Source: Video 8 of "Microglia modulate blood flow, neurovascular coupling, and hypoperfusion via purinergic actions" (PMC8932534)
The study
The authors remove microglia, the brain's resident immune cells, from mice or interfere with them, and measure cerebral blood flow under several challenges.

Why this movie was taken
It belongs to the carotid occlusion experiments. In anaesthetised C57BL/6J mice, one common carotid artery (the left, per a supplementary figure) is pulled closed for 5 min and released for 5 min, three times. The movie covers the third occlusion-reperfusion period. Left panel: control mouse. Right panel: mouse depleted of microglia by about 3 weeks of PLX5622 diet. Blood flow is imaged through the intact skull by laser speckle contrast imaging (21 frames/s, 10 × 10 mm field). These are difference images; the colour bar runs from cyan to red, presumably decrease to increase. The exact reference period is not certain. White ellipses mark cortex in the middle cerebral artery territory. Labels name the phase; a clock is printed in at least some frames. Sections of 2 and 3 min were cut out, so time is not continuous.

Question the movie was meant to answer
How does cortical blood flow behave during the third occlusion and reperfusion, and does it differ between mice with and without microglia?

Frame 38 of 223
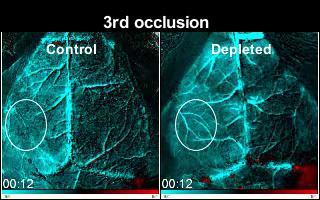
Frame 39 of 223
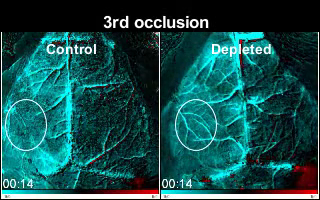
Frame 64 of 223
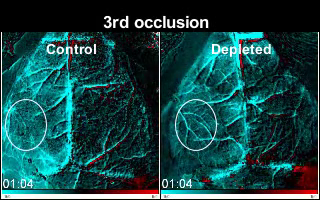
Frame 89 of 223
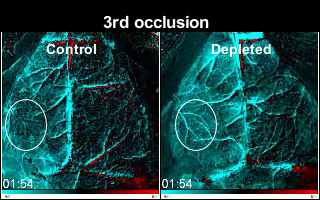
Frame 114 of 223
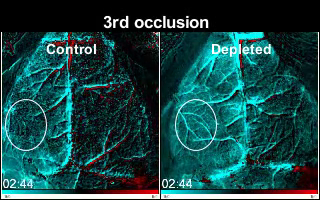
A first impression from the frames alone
Opposite time courses during sustained occlusion: depleted cortex recovers early and relapses, control recovers late and holds. Seen in frames: the depleted territory lightens between about 18 and 50 s, then loses about half of that gain, mostly by 01:30. The control stays at its low until about 40 s, then improves until about 02:20. Inference: a fast, probably myogenic or pressure-driven response may not need microglia, while a slower sustaining phase (for example purine or adenosine signalling) may need them. The depleted opposite hemisphere moves the same way more weakly, so systemic pressure accounts for some of it.

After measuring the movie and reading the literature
Early recovery then relapse, not shown microglial
In the one mouse without microglia, blood flow partly recovered within a minute of the third carotid occlusion and then sagged, while the one control mouse recovered slowly and held; the opposite hemisphere sagged too, and a single-animal trace in the paper has a similar shape, so nothing here shows that missing microglia caused it.

First, what cannot be tested: arterial pressure, other occlusions of these mice and full traces of other animals are not available. The comparison is one depleted mouse against one control, one occlusion each, so cause is open.

When a carotid is closed, its cortex loses pressure until collaterals and vasodilation compensate. Normal mice recover to about 90% within 30 s, and an acute phase can be separated from a subacute one by blocking nitric oxide in different ways. The first reader proposed a similar split, with microglia sustaining the slow phase.

The observation is real in these two mice. Depleted cortex falls to -120 colour units by 15 s, recovers to -83 near one minute, and slides to -102 by 1:50 and -107 by 2:50. Control cortex stays near -122 until about 40 s and climbs to -59 at 2:20. ROI placement, vessel selection, clipping in the ellipses and head shift do not create it.

The reader's own refutation test splits. Subtracting the opposite hemisphere one to one leaves 45% of the early gain lost between 1:00 and 1:45, but removes the later decline in the MCA and posterior regions. Yet the occluded side moves about four times as much as the other side while recovering, in both mice. Scaling by a gain fitted only on the rise accounts for the whole fast relapse, with residual loss in 2.3% of ROI pairs. So the bilateral swing is sufficient for it; pressure or anaesthesia as its source is inference.

That account is incomplete. The same gain overpredicts the later fall about sixfold, and after release the depleted territory dips by 10 units without the opposite side falling. Off-skull tissue shows no clear relapse. A local difference between animals therefore remains possible, and I hold the global explanation at about 55%.

Fig. S4b adds a caution. In one animal of unstated group, the third occlusion rises for about a minute and sags on both sides; the first two do not clearly relapse (by eye). Shape can differ between occlusions in one animal, though this animal could itself be depleted. Figs 7d and 8c plot only one mean per period.

The nearest opened study reversed xylazine to stabilise pressure and recorded it. I found neither for the source's occlusions in the passages read.

Verdict: observation confirmed in 1 of 1 pairs; the microglial two-phase reading is not supported, nor excluded. What is left as new is a single-mouse time course.

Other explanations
Exclusive shares, all judgements.
1. Animal-to-animal difference in collaterals, vascular reactivity or anaesthetic state unrelated to depletion: about 20%. For: n = 1 per group; recovery after carotid occlusion varies with collateral anatomy; fits the local dip after release. Against: does not itself explain the bilateral synchrony.
2. Loss of a microglia-dependent sustaining phase (purine/adenosine): about 8%. For: lower end-of-occlusion flow in depleted mice (Fig. 7d) and P2Y12R KO/PSB-0739 mice (Fig. 8c); one-to-one subtraction leaves a local relapse. Against: gain-scaled subtraction removes it; subtracted MCA flow does not keep falling; group plots have only end-period averages. No mark at first-occlusion ipsilateral flow, though microglial priming could explain that. Adenosine itself is untested here.
3. Carotid pull slackening and re-tightening: about 8%. For: lateral left pixels follow the swing (-48, -36, -44, -48), though possibly brain at the skull edge. Against: off-skull tissue stays -40, -37, -34, -35.
4. Head motion or registration: about 5%. For: the pattern changes at pull and release, and its fit to the occlusion pattern drifts slowly (0.98 at f41, 0.93 at f120). Against: shift at most 0.1 px during the relapse.
5. Display, reference or splice: about 4%. For: the reference is earlier second reperfusion, so the depleted ellipse starts at -64 to -71. Against: continuous clock, no clipping in either ellipse.

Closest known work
PMC10815552 (opened, passages), nearest: unilateral carotid occlusion in mice, laser speckle on PeriCam, ketamine-xylazine then atipamezole, pressure recorded. Controls recover to 90% within 30 s; acute (0-90 s) and subacute (90-300 s) phases differ in sensitivity: L-NAME hits the acute phase, NOS1/3 double knockout the subacute. Same: fast and slow phases that can be separated, with effects in both hemispheres. Differs: nitric oxide, single permanent occlusion, microglia intact. Left as new: only a rise and relapse in one depleted mouse during a third occlusion.
PMC8932534 (source, opened): lower end-of-occlusion flow without microglia; S4b plots a similar shape in one animal; no comparison of within-occlusion kinetics between groups.
PMC7349396 (opened, passages): vitamin D receptor mutants drop more and recover slowly, attributed partly to pial collaterals; pressure range enforced.
PMC8421455 and PMC12216979 (not opened): microglia and capillary tone; leads only.

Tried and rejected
Motion: template matching and phase correlation, no shift during relapse. Saturation: none in either ellipse. ROI choice: 200 and 300 jittered pairs, relapse always present in the 5-95% range. Vessel-only effect: parenchyma alike. Thread slip: off-skull tissue does not relapse, lateral pixels do; not closed. Single driver with fixed gain: works for the fast relapse, fails after 1:45 and after release. V2: flow rises broadly over both hemispheres in both mice during whisker stimulation, under different sedation; no test of this claim. Seven searches found no within-occlusion time course after microglia depletion. Fig. S4b could not be digitised (figures are not in the sandbox), so it is read by eye.

